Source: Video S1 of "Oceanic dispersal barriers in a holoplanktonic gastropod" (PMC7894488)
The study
The authors compare mitochondrial COI and nuclear 28S gene sequences, and shell shape, among L. bulimoides collected along a north-south Atlantic transect, with one Pacific sample for comparison. They ask how populations of this drifting snail are structured in the open ocean.

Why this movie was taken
It supports the description of the species' ecology and biology, not the genetic data. It appears to show one live, untreated animal in water, as a single light-coloured view on a dark background. No marker or stain is mentioned, so colours are presumably natural. The species has a small, thin, left-coiling aragonite shell (maximum length 2 mm) and two wing-like parapodia used for swimming. It feeds with an external mucous web, changes sex from male to female and fertilises internally. Where the animal was caught, the frame interval, playback speed and scale are not given; no clock or scale bar is visible in the first and last frames.

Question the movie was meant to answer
What does a living animal do while it is filmed, and what, if anything, can be seen of its movement, feeding or reproduction?

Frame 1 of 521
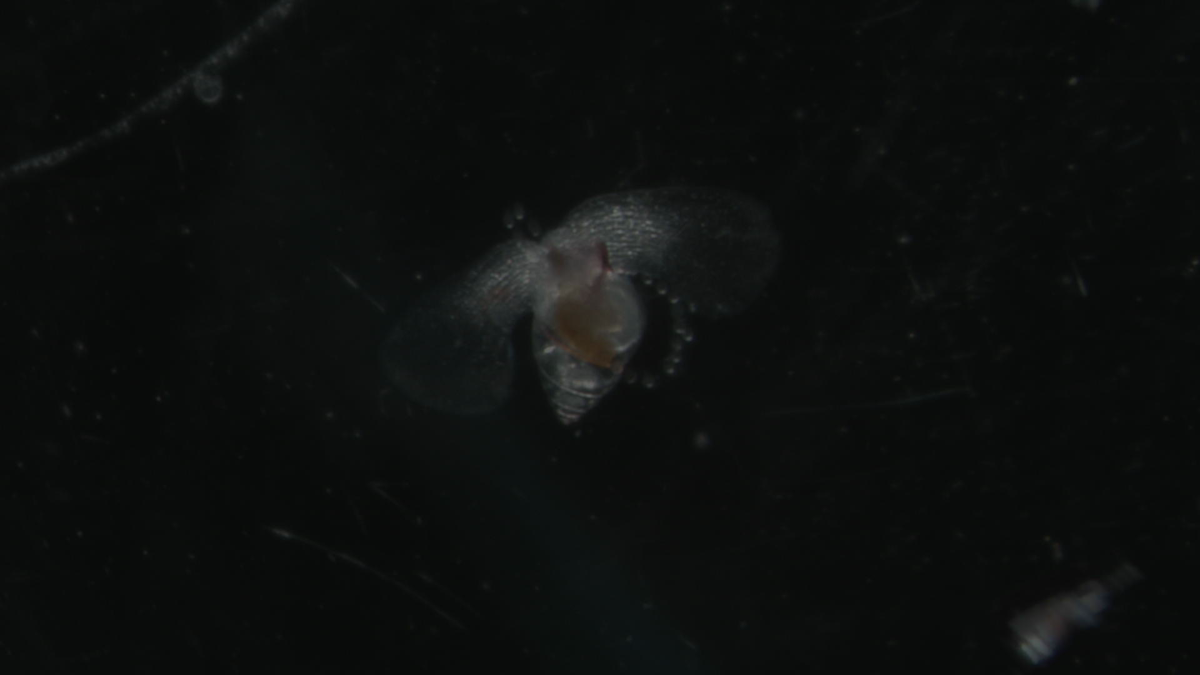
The animal is a living *Limacina bulimoides*, a snail whose foot has become two wing-like parapodia that serve as its swimming organs. It has extended its soft body from the shell and holds both wings spread, so it is active rather than withdrawn. Fine bright striations run through the inner part of each wing, probably the muscle bundles that drive the stroke, while the outer wing is thin and nearly transparent. The coiled shell tapers to an apex that points away from the wings. In pteropods the heavy shell generally hangs below the wings, and the animal sinks unless it beats them or is held up by its mucous web. The thin aragonite lets the viscera show through: the brown-orange mass in the large last whorl is probably digestive gland and gut, though gonad cannot be separated from it here.

A curved row of small, similar-sized beads runs beside the shell from near the aperture, with a few more on the other side of the head. Their regular size and chain-like arrangement suggest eggs held in mucus, but food particles or bubbles on a mucous strand remain possible. No feeding web is evident. The movie can test whether the wings beat, and whether the beads stay attached or are being released.

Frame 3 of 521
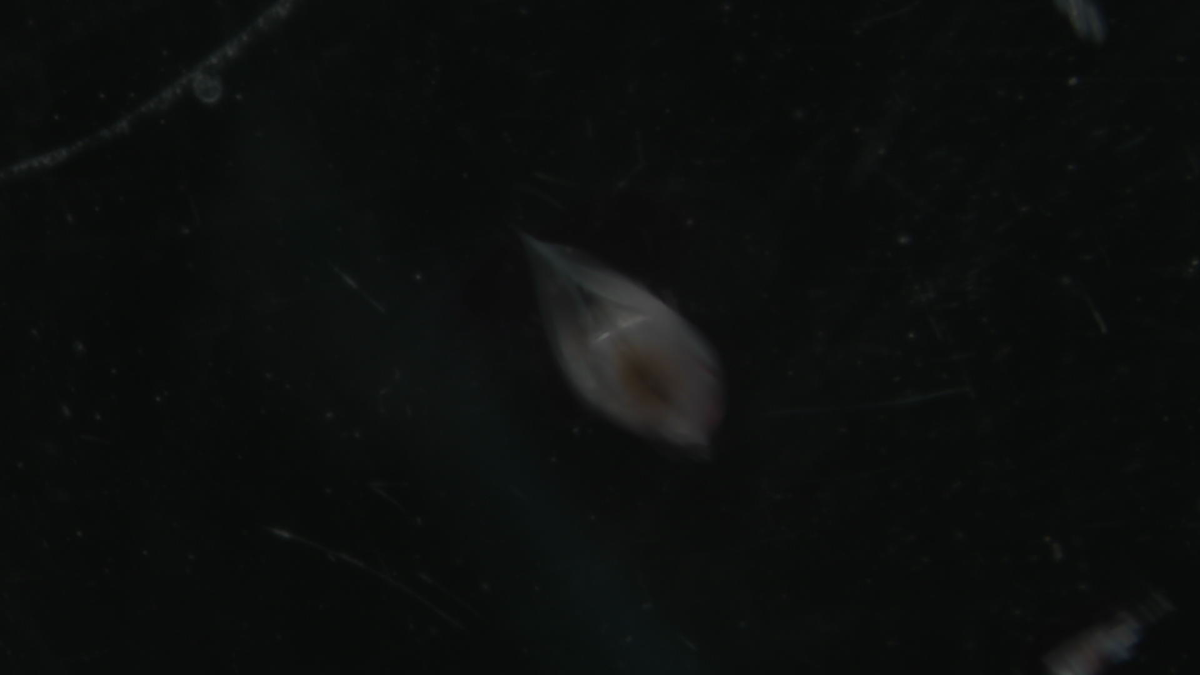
The snail has probably begun a wing stroke, and the whole animal moves with it. The two spread parapodia are no longer separate: the body has become a compact, blurred spindle, with pale folds converging to a point at one end and the brown visceral mass toward the other. The viscera have already shifted by about two fifths of a shell length. Reddish tissue like that at the head in the first frame lies at the end away from the folds, so the wings have probably swept back over the shell and past it rather than closing in front of the head. Blending of successive frames, and a shell smeared while rotating, could give part of this outline.

The settled particles nearby stay put, so the animal itself moved. In *Limacina* generally, wing muscles working against a fluid-filled interior drive such strokes, and the hanging shell pitches with each one. One closure cannot yet distinguish swimming from the start of withdrawal.

The beads can no longer be made out. With the body blurred and frames blending into each other, this does not show that they were released.

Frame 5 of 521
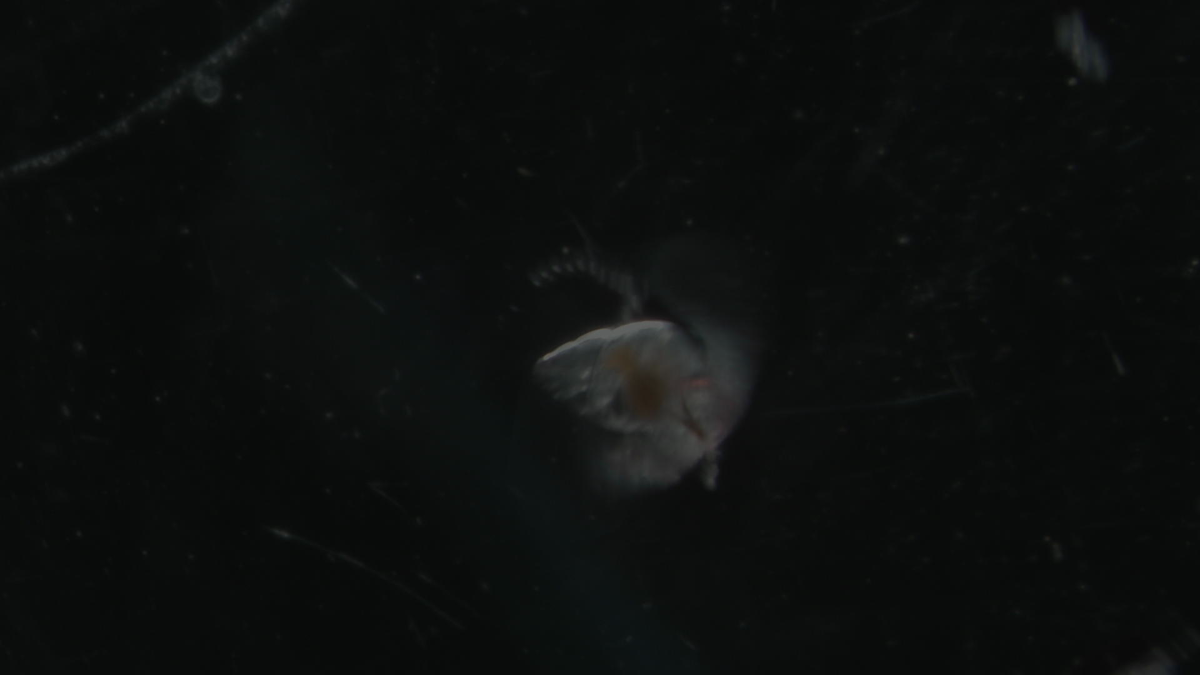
The snail reopens its wings instead of continuing to withdraw, so the earlier closure was most likely part of a swimming stroke. The shell reappears with its apex pointing away from the head, while two pale, blurred membranes separate to either side of the body. The visceral mass has scarcely shifted since the folded phase, so this part of the stroke moved the wings far more than the animal. The stroke as a whole did move it: the shell now lies about a quarter-turn from its first orientation, with the viscera about half a shell length away. In *Limacina*, opposing wing muscles working against internal fluid pressure probably produce this folding and re-spreading.

The curved bead row is visible again beside the shell, as is the small cluster near the head, so neither was shed. The row appears to join the animal by a faint strand, and its streaked beads suggest it was pulled along. This favours beads held in mucus, but does not distinguish eggs from trapped food.

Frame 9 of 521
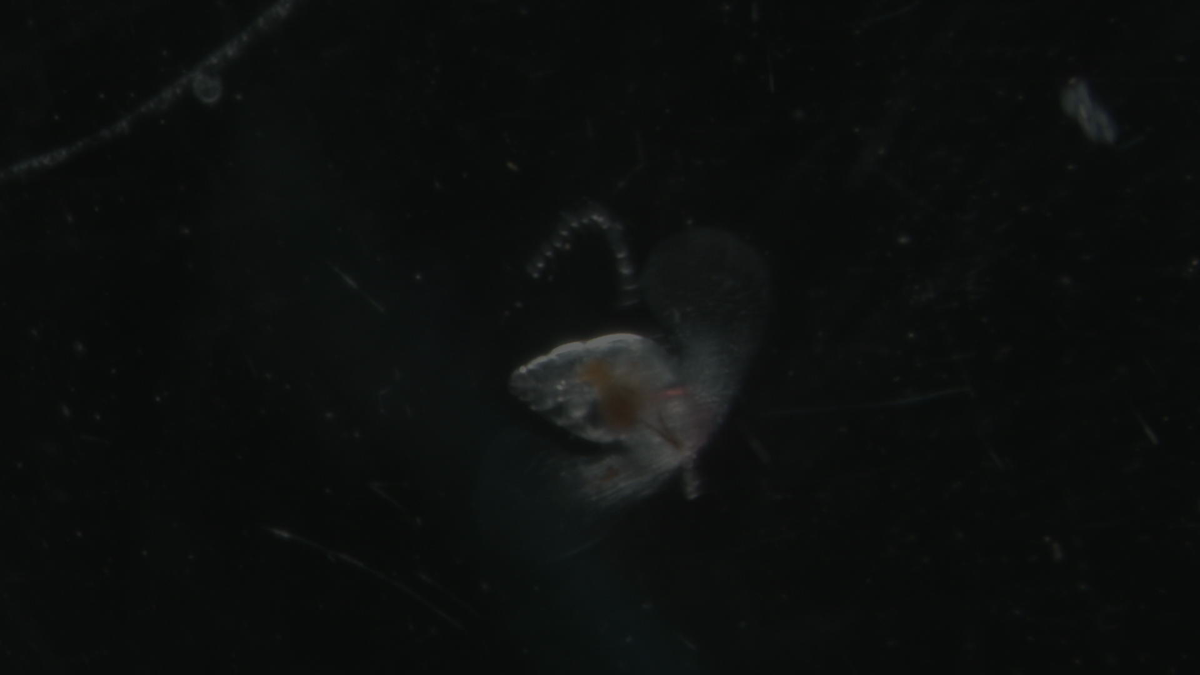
The snail finishes re-spreading its parapodia and then holds them open, so this is a pause between strokes rather than continuous beating. The fast part ends within one frame. After that both wings keep nearly the same outline, with striated bases and thin, transparent outer paddles. Internal fluid pressure and sustained muscle tone probably keep them stiff.

With the wings held out, the body slides slowly apex-first by roughly a fifth of a shell length. That could be recoil from the opening stroke, or sinking under the shell's weight, but the direction of gravity in this view is unknown.

The small bead cluster at the head travels with the animal, so it is probably stuck to it. The longer row behaves differently: its free end stays put, its middle bows outward and a gap opens between its near end and the shell. The row is therefore a flexible string, probably moved by water from the stroke. This weakens my earlier suggestion of a strand tethering it to the animal, although a transparent mucous link could remain. Its beads still cannot be identified as eggs.

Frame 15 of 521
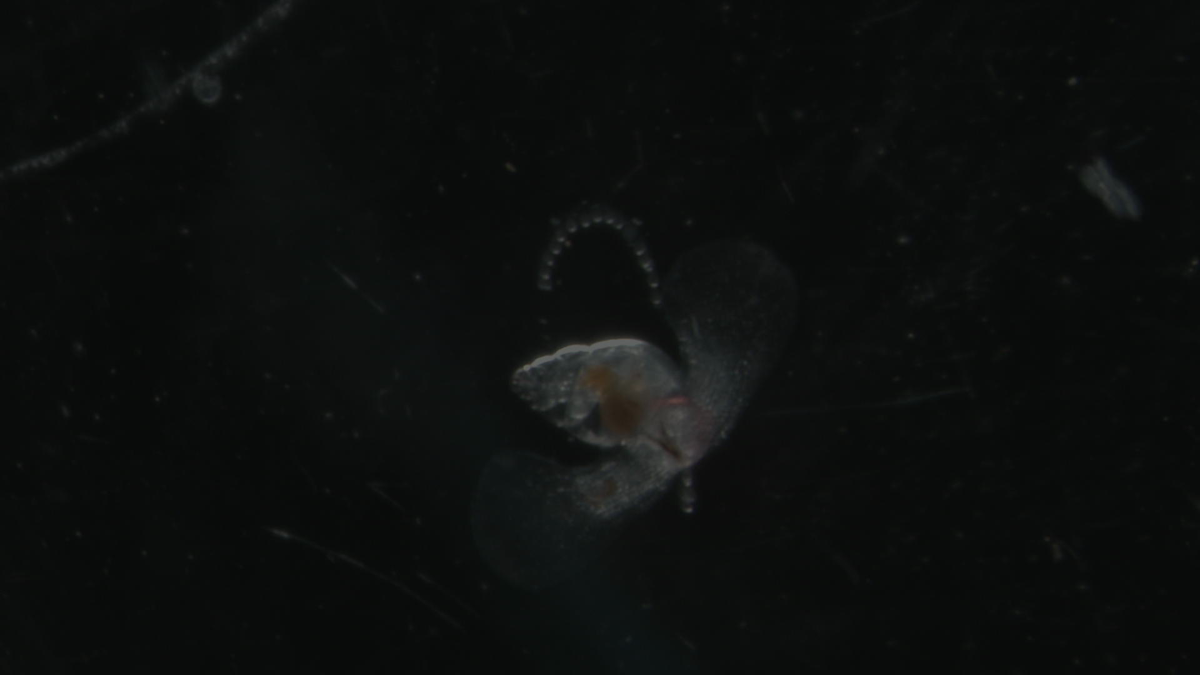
The snail holds its glide posture and its body comes to rest, with both parapodia still spread and no new stroke. The shell apex and visceral mass keep their place, so the earlier apex-first slide was probably recoil from the opening stroke. Free sinking would have continued, unless the shell now rests on the dish. The wings still shift slightly outward, perhaps as the muscles settle to a steady tone, and both paddles are now clearly outlined.

A flake off to one side keeps drifting, slowing slightly at the end, while settled specks stay fixed. Some water is therefore probably still moving, though the flake may also be sinking.

The bead row opens into a wider arch, and its near end moves outward with the adjacent wing edge. This revives a transparent mucous link to the wing, which my last note thought less likely, although water pushed by the wing could do the same. The head cluster now trails as a short chain, perhaps part of the same strand. Eggs and trapped particles remain equally possible.

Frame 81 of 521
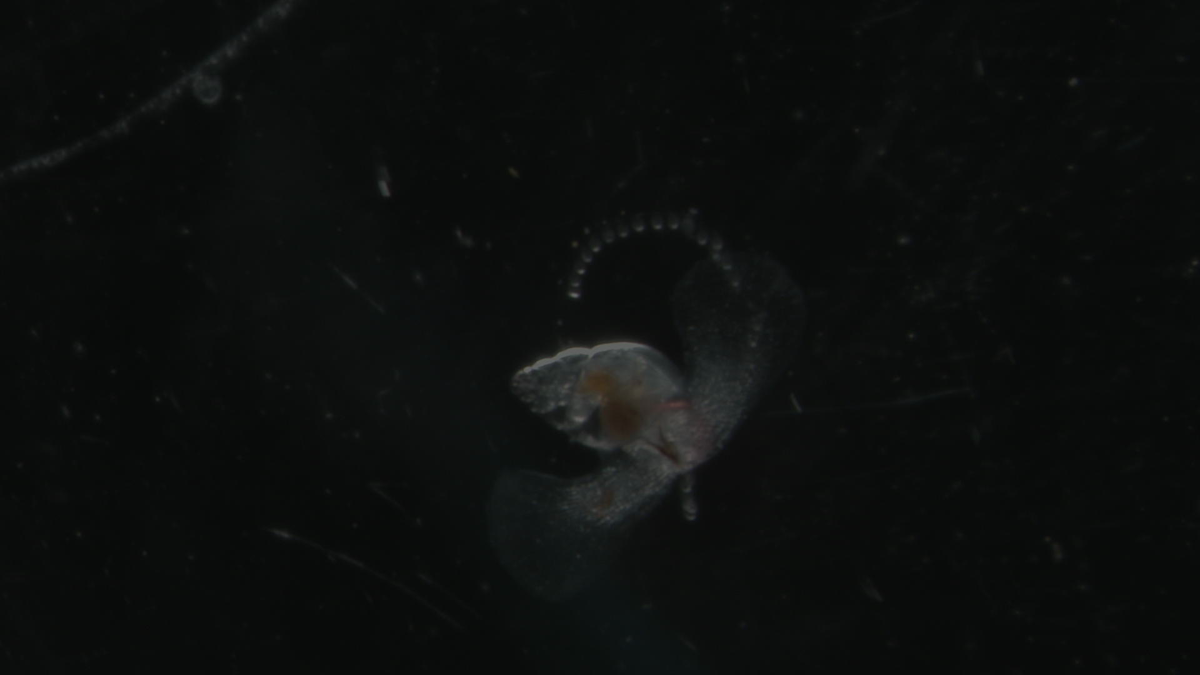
The snail holds its long pause: both parapodia stay extended, the shell and visceral mass keep their place, and no stroke or withdrawal appears in the sampled frames. The wing opposite the bead row swings slightly away from the shell, probably a slow adjustment of muscle tone. This steadiness suggests the animal is supported, perhaps by the dish or by unseen mucus, rather than freely sinking.

The bead row is what changes. Its near end moves onto the adjacent wing, fastest midway through the interval and then slowing, while its free end follows a shorter distance. Faint specks now line up along that wing toward the head, so the strand may continue across it. In *Limacina*, cilia on the wings and footlobes carry mucus and food to the mouth, so slow ciliary transport could be pulling the string. Residual water flow is also possible, because loose flakes drift past in broadly one direction, though they may be sinking. Nothing is seen entering the mouth, and the beads remain unidentified.

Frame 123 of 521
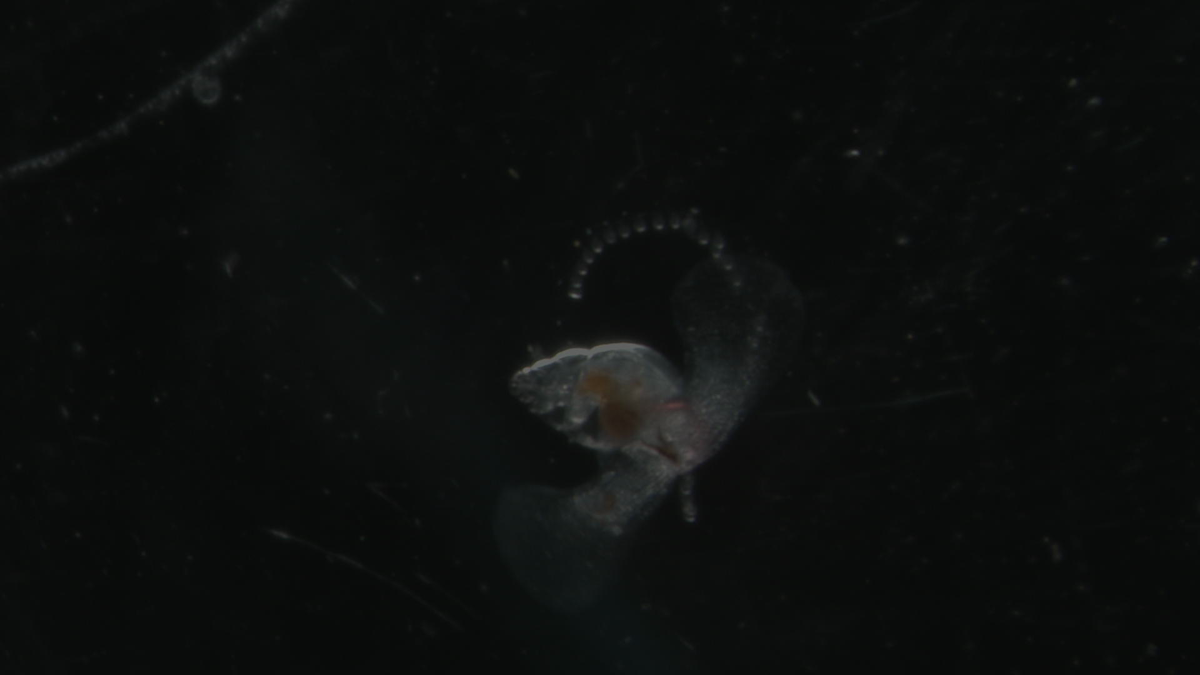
The snail keeps gliding or resting with both parapodia spread, and the most telling change is what happens to a drifting flake that meets the wing opposite the bead row. The flake approaches the wing tip while gradually slowing, then loses more than half its speed on arrival, turns, and creeps along the wing toward its base. A second, smaller flake drifts steadily up to the shell apex without such a turn. The first flake may have touched mucus or entered a current from the wing's cilia, which in *Limacina* can carry particles toward the mouth. Water deflected around the wing would also turn it, and no ingestion is seen.

The bead row now holds its place on and beside the other wing, so the continuous ciliary pull I suggested earlier gains no support; its earlier shift may have been settling flow. Late in the interval, the wing met by the flake tilts slightly away from the shell, perhaps a small muscle adjustment, but not a stroke.

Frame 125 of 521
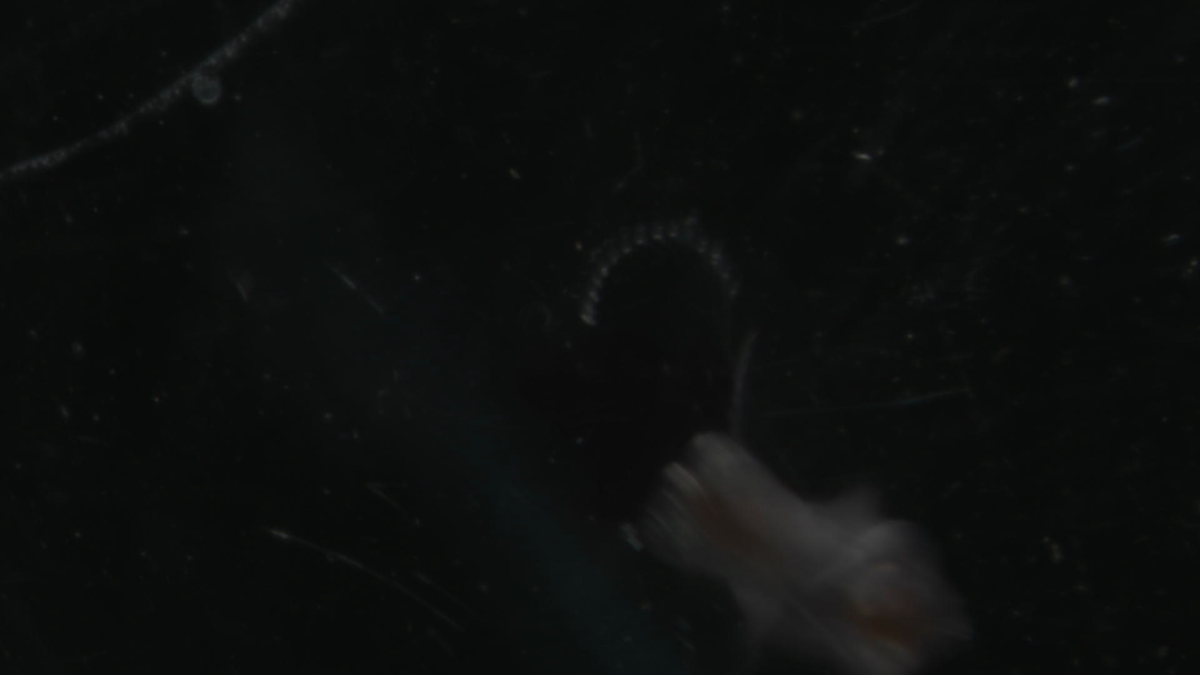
The snail ends its long pause with a sudden burst of swimming. Within two frames, its visceral mass shifts by about two shell lengths, roughly head-first and away from where the apex pointed, and the front of the animal reaches the edge of the view. The wings and shell merge into a blurred body. Two brown masses are most likely one animal caught at successive positions by frame blending. The first stroke mainly turned the animal and moved the viscera about half a shell length; this burst carries them roughly four times as far, so the dish or mucus was not holding the snail firmly. Rapid contraction of the wing muscles probably provides the thrust, although the stroke itself is unresolved. Two drifting flakes had just reached the wing and the shell apex, so touch is a possible trigger, but the first had lain along the wing for about twenty frames without one.

Most of the bead row stays behind, so it is not firmly fixed to the wing or shell. However, the specks that lined the wing are replaced by a thin, nearly straight streak between the row's near end and the departing snail, and the free end shifts toward the vacated space. This favours a stretching mucous strand, though wake could drag it too. The two bright specks left near the trailing end are the flake that had been creeping along the wing: it stays behind as the snail leaves, so it was neither eaten nor firmly trapped in mucus. Neither feeding nor egg release is shown.

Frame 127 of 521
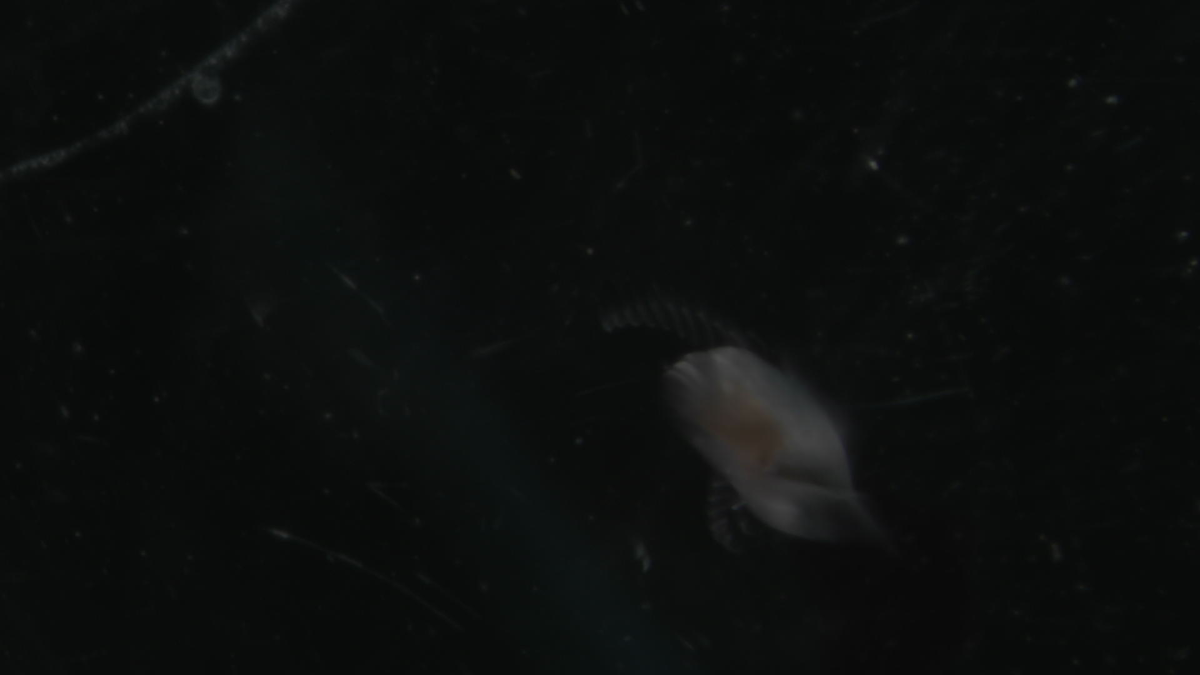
The snail reverses its dash rather than swimming away. Its visceral mass is still near the far point one frame later, then comes back by nearly one and a half shell lengths, leaving it a little short of one shell length from its resting place. It is now a compact spindle, with pale folds converging to a point beyond the brown viscera, so the parapodia are probably folded again. In the first stroke the folds lay over the apex side; here they lie ahead of the head, so the wings are probably at the opposite end of their sweep. The return could be the recovery half of a stroke, with the heavy shell pitching the body back, or pull from stretched mucus. The blur does not separate these.

The bead row now gives better evidence of a tether. Its arch straightens into a streaked line running to the snail while the animal is away, then comes to lie close against the returning body. A second bead cluster still lies beside the snail, streaked as if swung along with it. The flake shed from the wing drifts off separately, which distinguishes it from the beads. Neither beads nor movement show feeding or egg release.

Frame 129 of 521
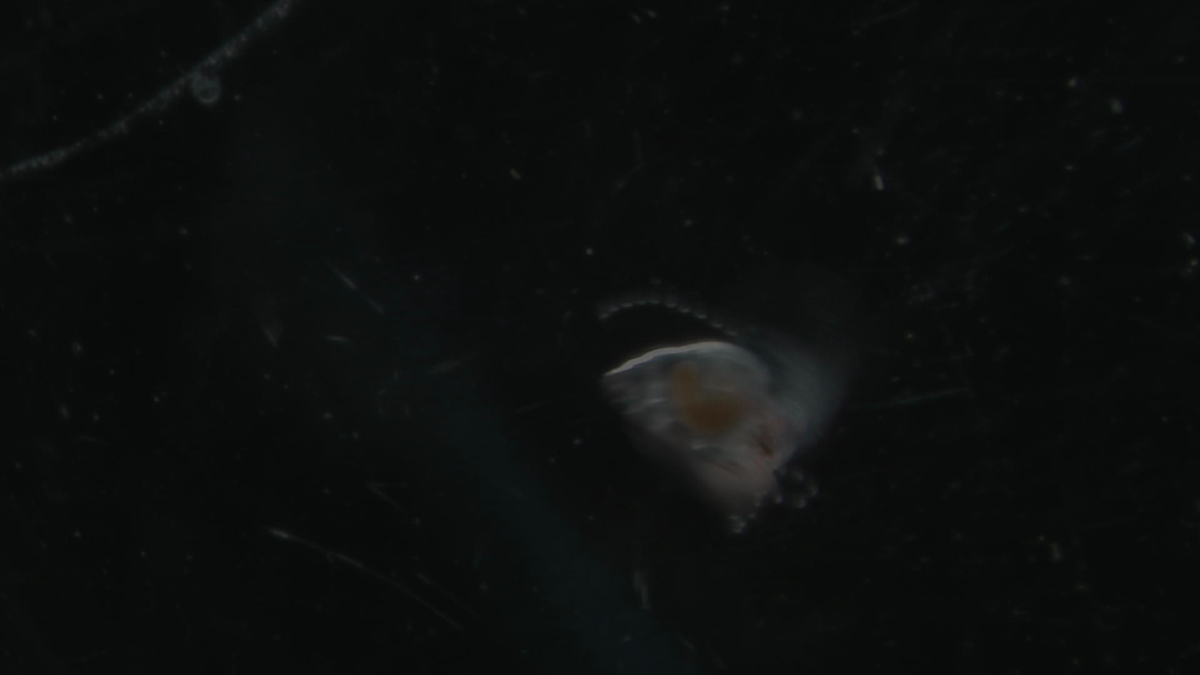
The snail comes out of the folded phase and begins to re-spread its wings, so the dash ends in a closing-and-reopening sequence like the first stroke. The visceral mass slides back by nearly another third of a shell length, mostly in the first frame and then more slowly, suggesting that drag is damping the recoil. One pale, transparent parapodium swings out as a blur on one side. A pinkish lobe now trails from the head back beside the shell; it is probably the other wing folding from ahead of the head toward the apex. The sharp bright rim on the opposite side is probably the shell's edge tapering to the apex, although a wing seen edge-on could look similar.

The long bead row stops swinging and resolves into separate beads in a gentle arch ending beside the reopening wing. Smaller clusters follow the edge and tip of the pinkish lobe, with more beads than the short head chain showed before the burst. Some may come from the strand that had lain across the wing, so adhesive mucus probably survived the burst and was swept round with the animal. The flake shed from the wing keeps drifting away. No bead is seen being swallowed or laid.

